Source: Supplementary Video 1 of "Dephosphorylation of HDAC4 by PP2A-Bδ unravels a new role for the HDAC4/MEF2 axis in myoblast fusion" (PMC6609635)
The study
The authors use mouse C2C12 myoblasts and zebrafish embryos to test what the phosphatase PP2A, and its regulatory subunit B55δ (Bδ), do while myoblasts turn into multinucleated muscle cells. In C2C12 cells they lower Bδ with shRNAs and compare with control cells.

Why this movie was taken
It is the control for a companion movie of Bδ-depleted cells. According to the text, control C2C12 cells were filmed after 2 days in differentiation medium (2% horse serum). The exact control line is not stated for the movie. Cells were transfected with Utrophin-GFP (green), which labels filamentous actin, then reseeded in a chamber slide and imaged live on a Nikon confocal microscope. There is a single panel, with no other marker. The methods give 4 h of imaging; the frame interval and scale are not given, and no clock or scale bar is visible in the frames supplied.

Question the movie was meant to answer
How do the shape, the actin and the edges of a differentiating control myoblast behave over time, and where on the cell does any membrane activity take place?

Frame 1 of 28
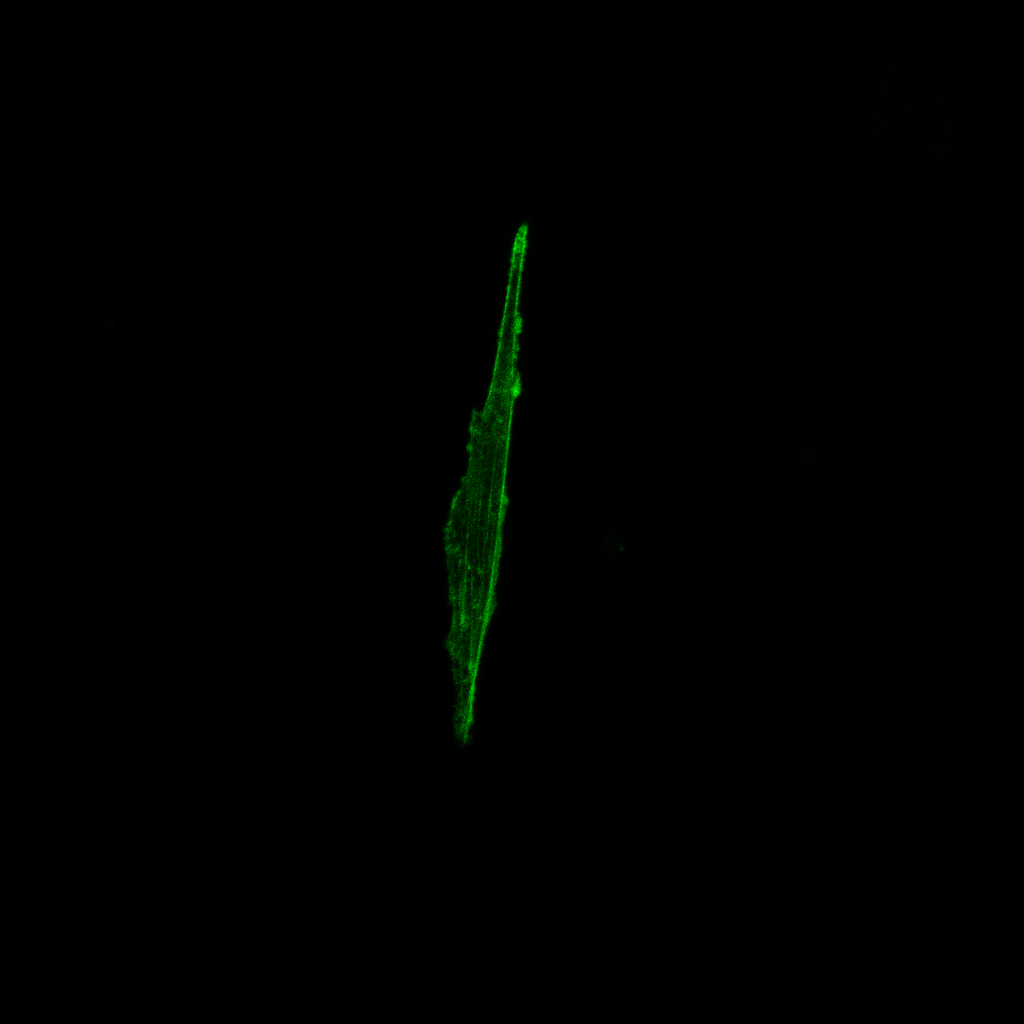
This C2C12 myoblast, two days into low-serum differentiation, has the bipolar spindle form that differentiating myoblasts adopt, although no marker here shows that it has left the cell cycle or is ready to fuse. Myoblasts that leave the cell cycle normally elongate, align with neighbours and merge into multinucleated myotubes, and actin serves each step: contractile bundles hold the long axis under tension, while branched networks push out the membrane used for migration and contact. Utrophin-GFP binds filamentous actin, so it reports where filaments are concentrated, not whether they are growing or contracting. Utrophin probes label fast-turning lamellipodia and filopodia poorly [PMC10976963], so the thinnest edges may extend beyond what shines.

Here the cell carries long, parallel bundles, probably stress fibres, through its wider body, and stronger cables along its margins that continue into one drawn-out, narrow arm. Smooth, taut edges beside the cables suggest tension between anchored ends. Actin-rich bumps and small ruffle-like lobes interrupt these edges, on the flanks of the arm and along the broader side of the body, so protrusive activity does not look confined to the two tips. One frame cannot say whether these lobes are lamellipodia, blebs or retracting remnants; their lifetimes will help. No labelled neighbour touches the cell, so this control tests its own shape maintenance and edge behaviour, the baseline for judging Bδ loss.

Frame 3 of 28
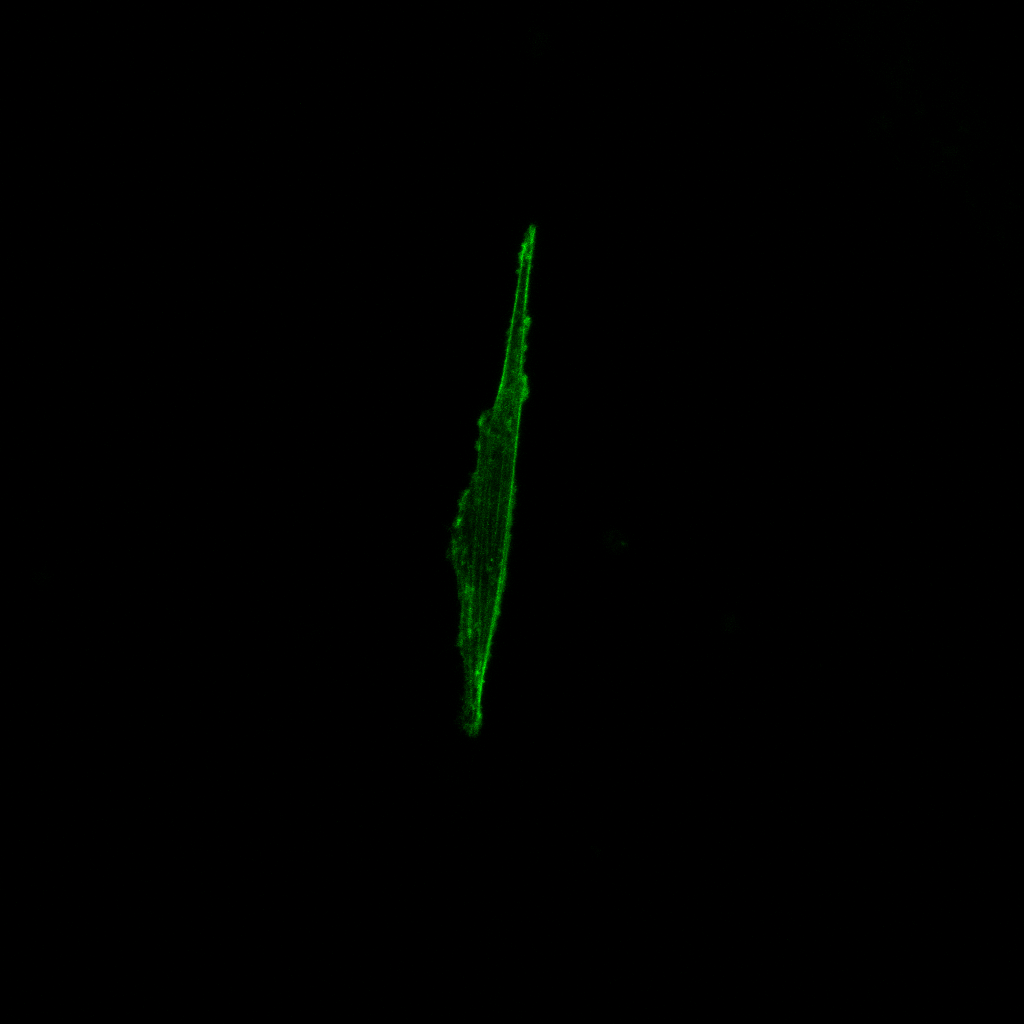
The myoblast is remodelling its edge while holding its spindle form: the marginal cables and parallel bundles persist, so the contractile frame looks stable while the cortex outside it turns over. On the flank of the arm, the two main actin-rich lobes stay at roughly the same sites but change shape. The one nearer the tip narrows into a compact knob, while the dense Utrophin-GFP spot in the other spreads out and dims. Across the cell, the shoulder where arm meets body rounds into a small actin-rich lobe, and a bump lower on that side flattens.

Lobes that keep their place while their F-actin redistributes suggest local, probably branched-actin ruffling at favoured sites, rather than simple retraction remnants, though blebs recurring there remain possible. The tip opposite the arm draws in slightly and becomes blunter, perhaps through weakened adhesion. The sideways shift of the whole cell may include stage drift, so it is not good evidence of migration.

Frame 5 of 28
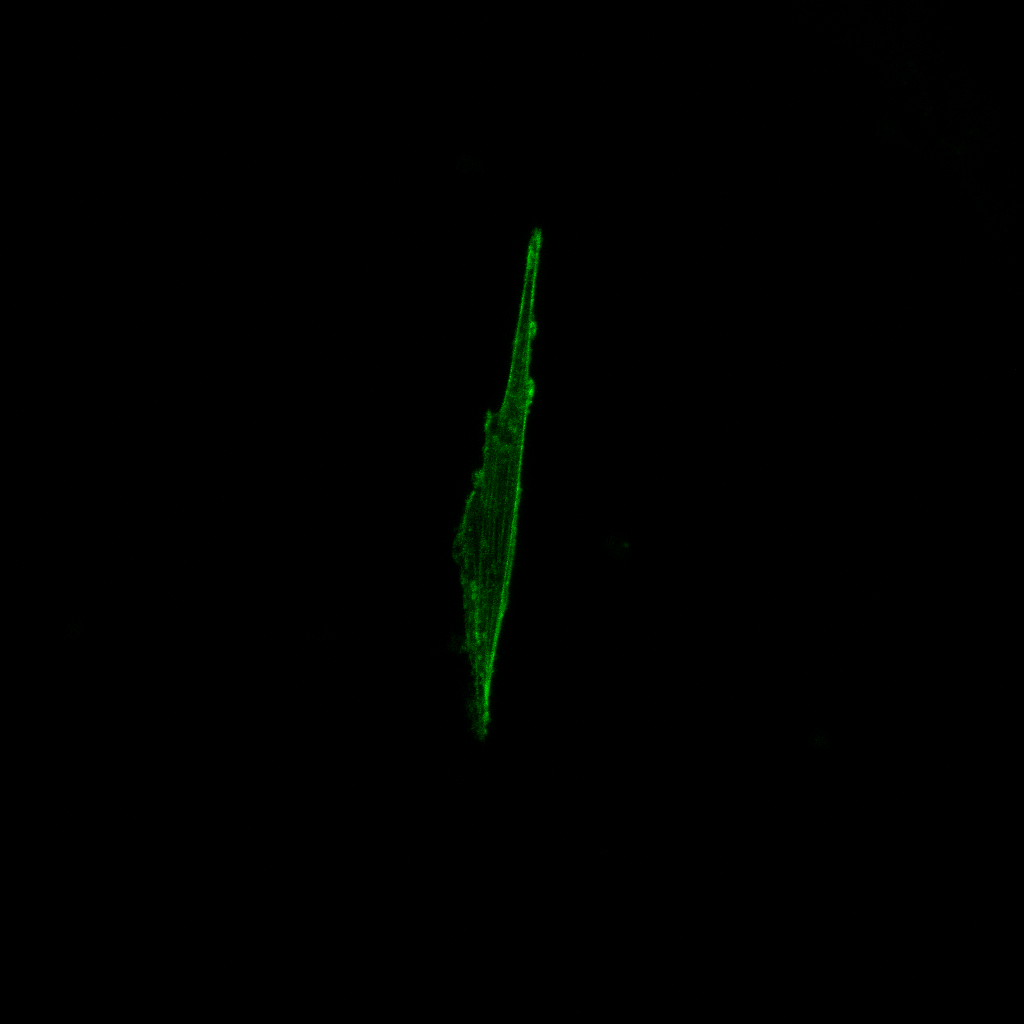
The myoblast keeps recycling F-actin at its edges while its long bundles and the smooth marginal cable opposite the broad side stay intact. On the arm, the lobe nearer the tip spreads toward the body, then rounds into a bulge whose rim is richer in Utrophin-GFP than its centre. The lobe below regains a dense spot, while the small bump between them flattens. A rim like this fits either a folded ruffle or a bleb rebuilding its cortex. If the planned 28-frame series spans 4 h, frames are about 9 min apart, whereas one bleb cycle typically lasts about a minute [PMC4632591]; lobes seen in each frame would then be recurring or unusually long-lived for single blebs.

The shoulder lobe narrows into an upright projection beside the arm. On the broad side, a new lobe appears below it, while the ragged edge beyond becomes smoother. Nearer the end opposite the arm, where the body narrows, a broad, dim protrusion spreads sideways from the site of an earlier bump. Its weak, diffuse Utrophin-GFP suggests a thin sheet, perhaps a small lamellipodium, pushing out across the long axis. The end itself tapers, so the blunting noted earlier was temporary, probably because its soft fringe retracts.

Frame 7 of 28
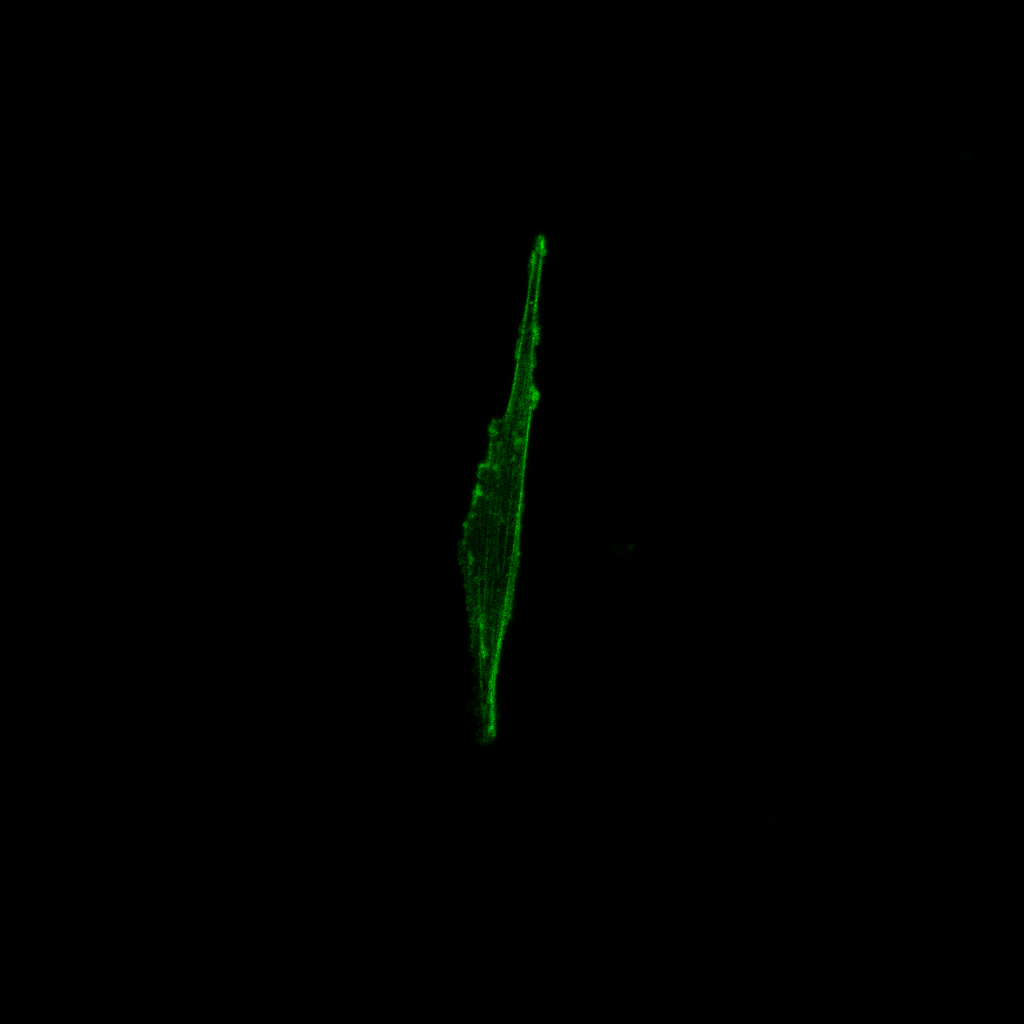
The myoblast spreads its edge activity to new sites while its tension-bearing frame persists. Small lobes rise along the arm margin opposite the recurring ones, a stretch that had carried only a slight bump at the start and was nearly smooth by the last frame, so a marginal cable does not keep an edge quiet for good. The two older lobes persist, as expected of locally sustained ruffling, although repeated blebbing is not excluded. The upright shoulder projection rounds back into a knob, and the lobe below it flattens along the edge before separate actin-rich bumps reappear.

Near the arm's base, patches rich in Utrophin-GFP become clearer inside the outline; these may be dorsal ruffles or cortical actin folds, though a slight focus change could contribute. Toward the opposite end, the dim side protrusion collapses within one frame and the surrounding fringe thins, leaving the main cable and a thinner bundle more distinct. Probably thin membrane is withdrawing around anchored bundles. The arm tip has also crept toward the body by slightly more than the drift of a separate faint spot, leaving the cell about 3% shorter than at the start. The cell is therefore contracting a little along its axis, if anything, with no net extension yet.

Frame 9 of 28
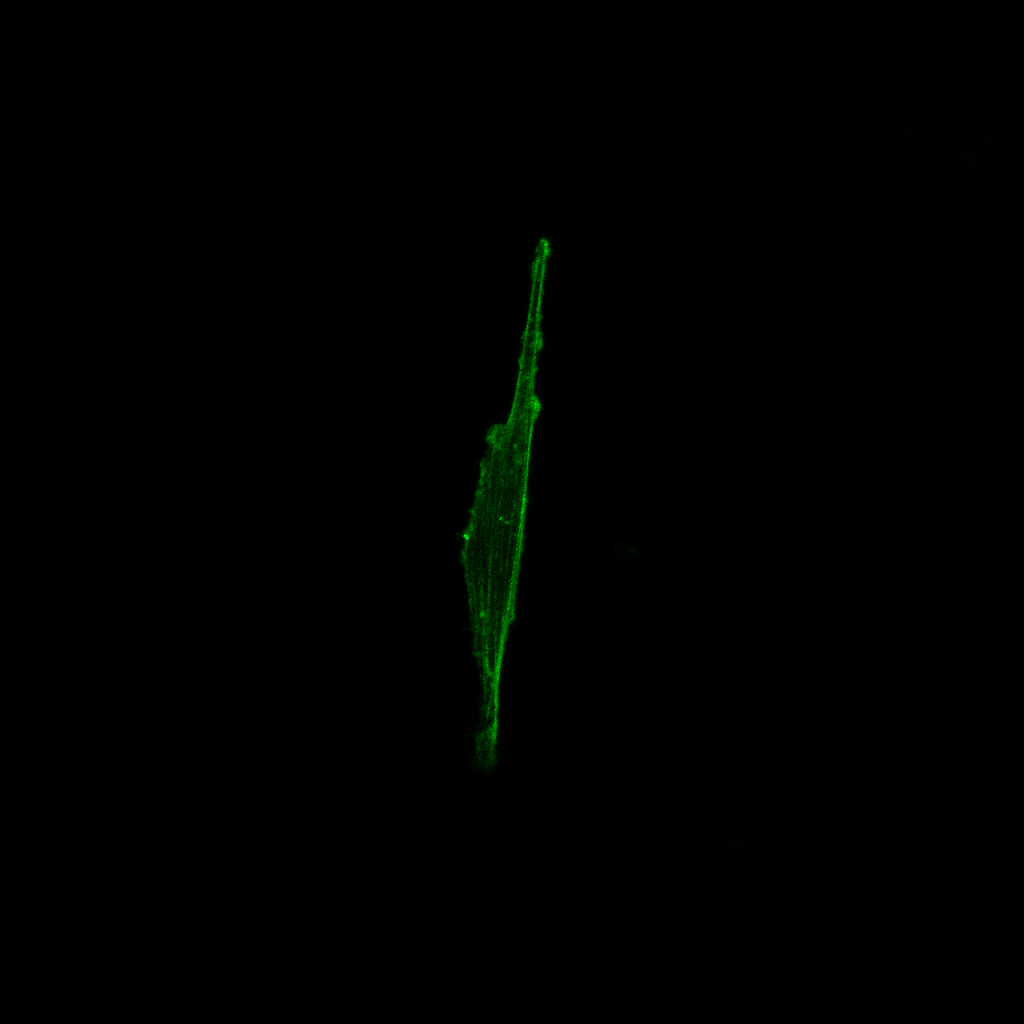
The myoblast now lengthens at the end opposite the arm, by about 5% of its length in two frames: a soft, faintly labelled fringe pushes progressively past the old tip, while the arm tip moves only about as far as the drifting reference spot. The withdrawal noted there earlier was therefore temporary. Its diffuse F-actin, lying beyond the cable ends, suggests that a thin sheet, probably a lamellipodium, is advancing before bundles fill it. Behind it, the thinner bundle and the main cable now meet in a clearer V, perhaps converging on shared adhesions. The dense lobe at the arm's base, meanwhile, shifts toward the body by more than the drift, so it is carried along the arm and does not mark a fixed spot on the substrate.

On the broad side, the shoulder first thins as an elongated actin-rich patch gathers just below it; the patch then disperses and the shoulder swells into a larger rounded lobe. This fits recurrent ruffling, though not a proven transfer of actin between sites. Internal patches fade as parallel bundles become more visible, partly perhaps through focus. At the widest margin, a small actin-rich projection reaches out beyond the edge, then dims as a compact Utrophin-GFP spot gathers at its base, which looks like a brief probe of the substrate being withdrawn.

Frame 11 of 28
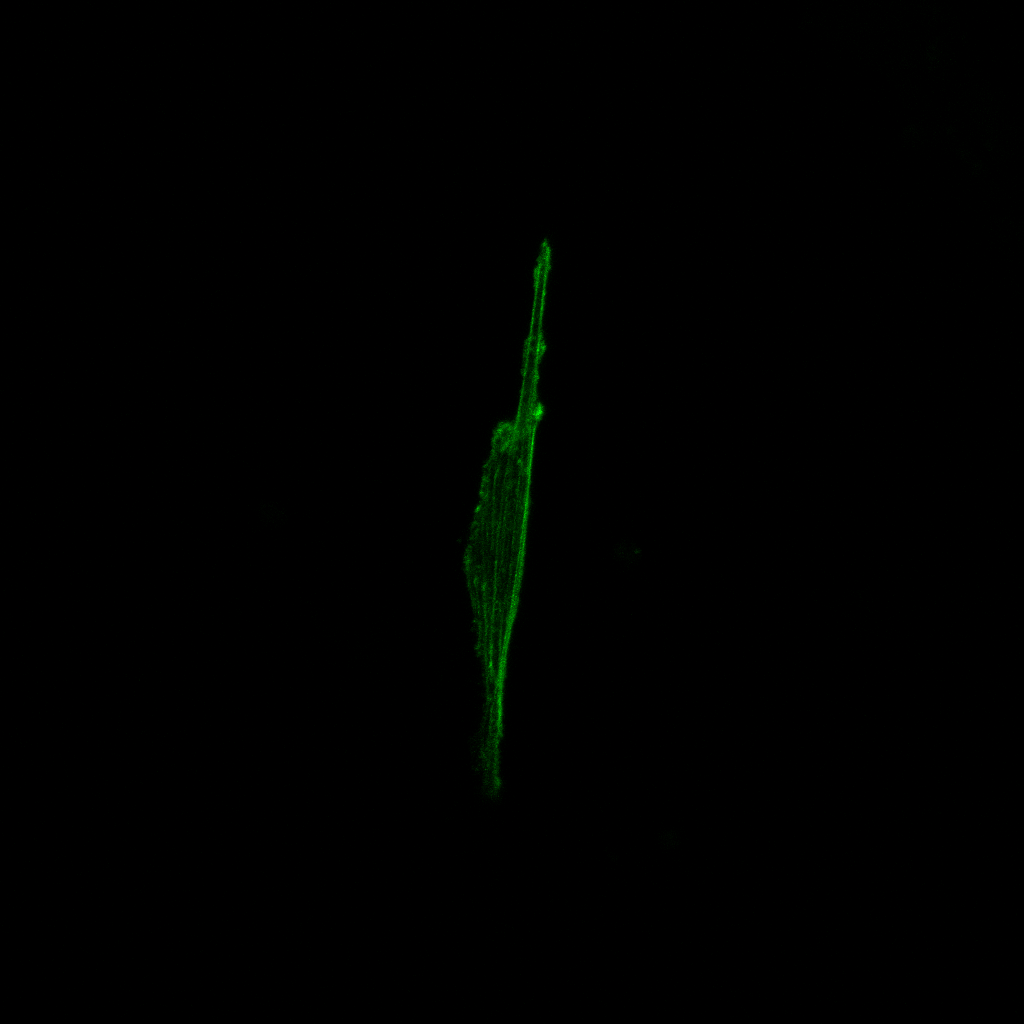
The myoblast keeps elongating from one end: the end opposite the arm advances by about another 5% of cell length while the arm tip holds its position, so the cell stretches rather than glides. The main cable's line now continues as a sharper margin well into what was mostly soft fringe, ending in a small actin-rich spot. This supports the earlier idea of a thin sheet advancing first and bundled F-actin following; whether the spot marks a new adhesion is not shown.

At the arm's base, the lobe above the main cable condenses from an elongated patch into a compact, Utrophin-rich knob. Across from it, the shoulder lobe first flattens, exposing a bundle running from the arm margin into the body, then swells into a larger rounded lobe with a rim brighter than its centre. A folding ruffle fits, but so does a bleb rebuilding its cortex. At the widest margin the compact spot disperses, yet a faint speck stays just outside the edge where the small projection had reached. The cell probably withdrew the projection and left a scrap of actin-containing membrane stuck to the substrate, as retracting fibres often do.

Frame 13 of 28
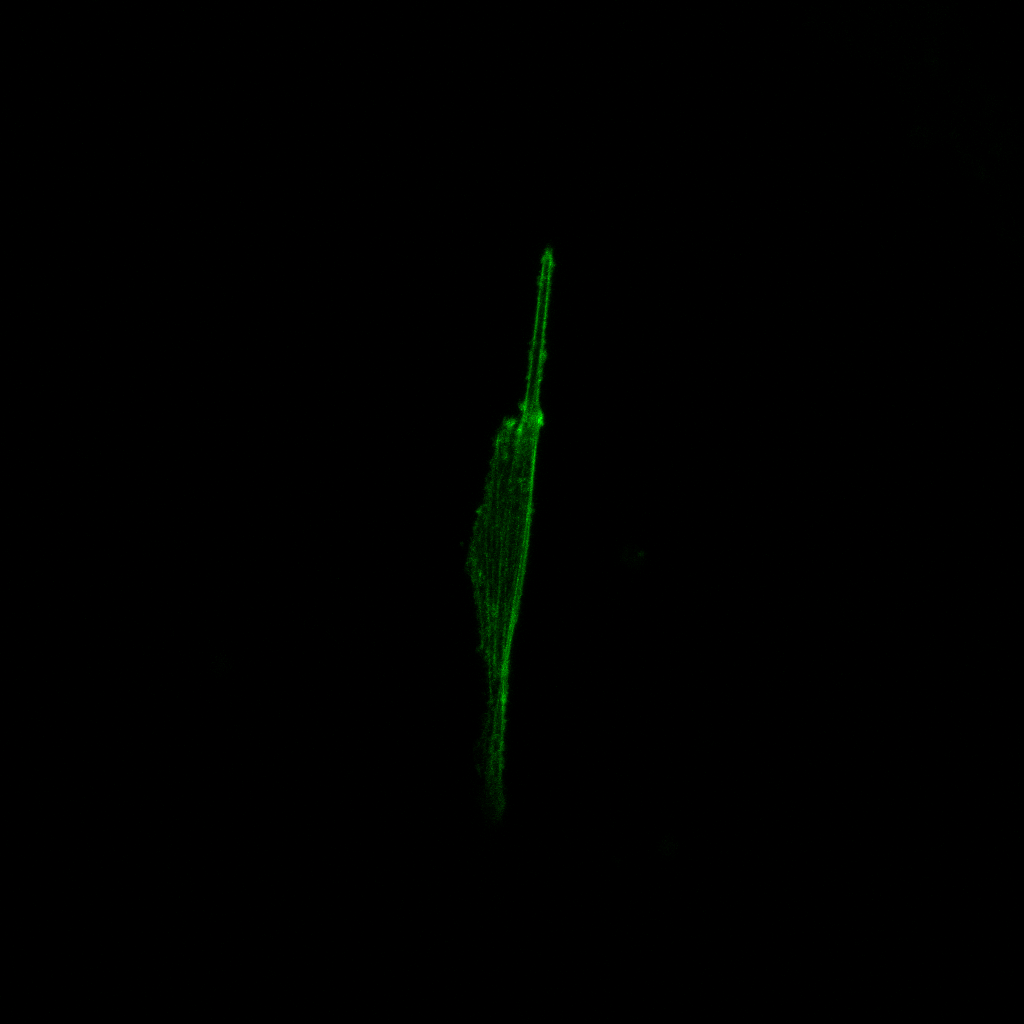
The myoblast continues to advance at the end opposite the arm, while the arm tip now draws back slightly more than the drifting reference spot. The two lobes on the arm shift by about the same amount, so the arm slides toward the body as one piece, probably because its adhesion is weakening, and this slip offsets part of the stretching: the cell gains only about 2–3% in length. The V where bundles converge stays put on the substrate, so the slip does not extend to the whole cell. Diffuse F-actin again leads at the advancing end. The terminal spot moves forward with the margin and blurs, so it travels with the protruding edge and was not a fixed anchor.

Along the arm, the lobes flatten and two parallel cables stand out, perhaps because membrane is drawn taut as ruffling subsides, although focus may contribute.

At the shoulder, the rounded lobe narrows, then collapses into a compact Utrophin-rich cap, opening a notch beside the arm. A new lobe swells on the adjacent margin and shrinks to a small knob, with dense F-actin below it. Local ruffle or bleb retraction fits; the opposite knob persists, flatter against the margin.

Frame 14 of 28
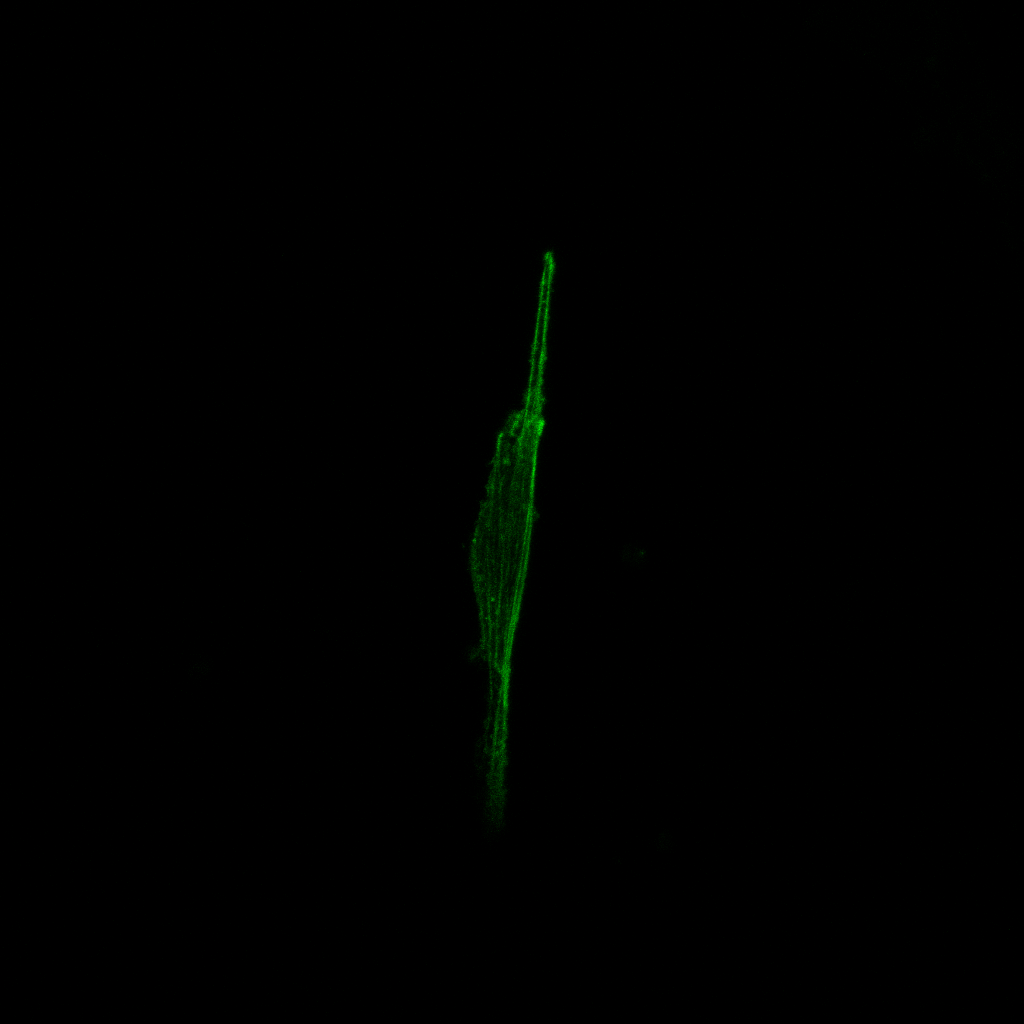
The myoblast re-covers the notch at its shoulder with fresh protrusion, so the collapse seen there was one phase of a cycle and not a lasting withdrawal. The compact cap disperses, and a soft, faintly labelled veil now spans the gap to the arm, with a denser Utrophin-GFP streak inside it. The small knob on the adjacent margin is no longer distinct, having probably flattened or merged into the veil. A broad, dim sheet with an internal fold fits ruffling better than a round bleb with a bright rim, though it does not exclude earlier blebbing.

Beside the veil, a short actin bundle ends in a brighter tip at the body's corner, perhaps at an adhesion holding that edge. The knob opposite survives but shifts toward the body. The far end edges forward only about as far as the arm tip slips after it, so stretching has stalled and the cell now creeps along its axis at nearly constant length. Near where the body narrows, a dim side protrusion spreads again from the same stretch of flank that put one out earlier and then lost it, so protrusion recurs at a second fixed site besides the shoulder. A small bump also rises on the otherwise smooth main cable margin.

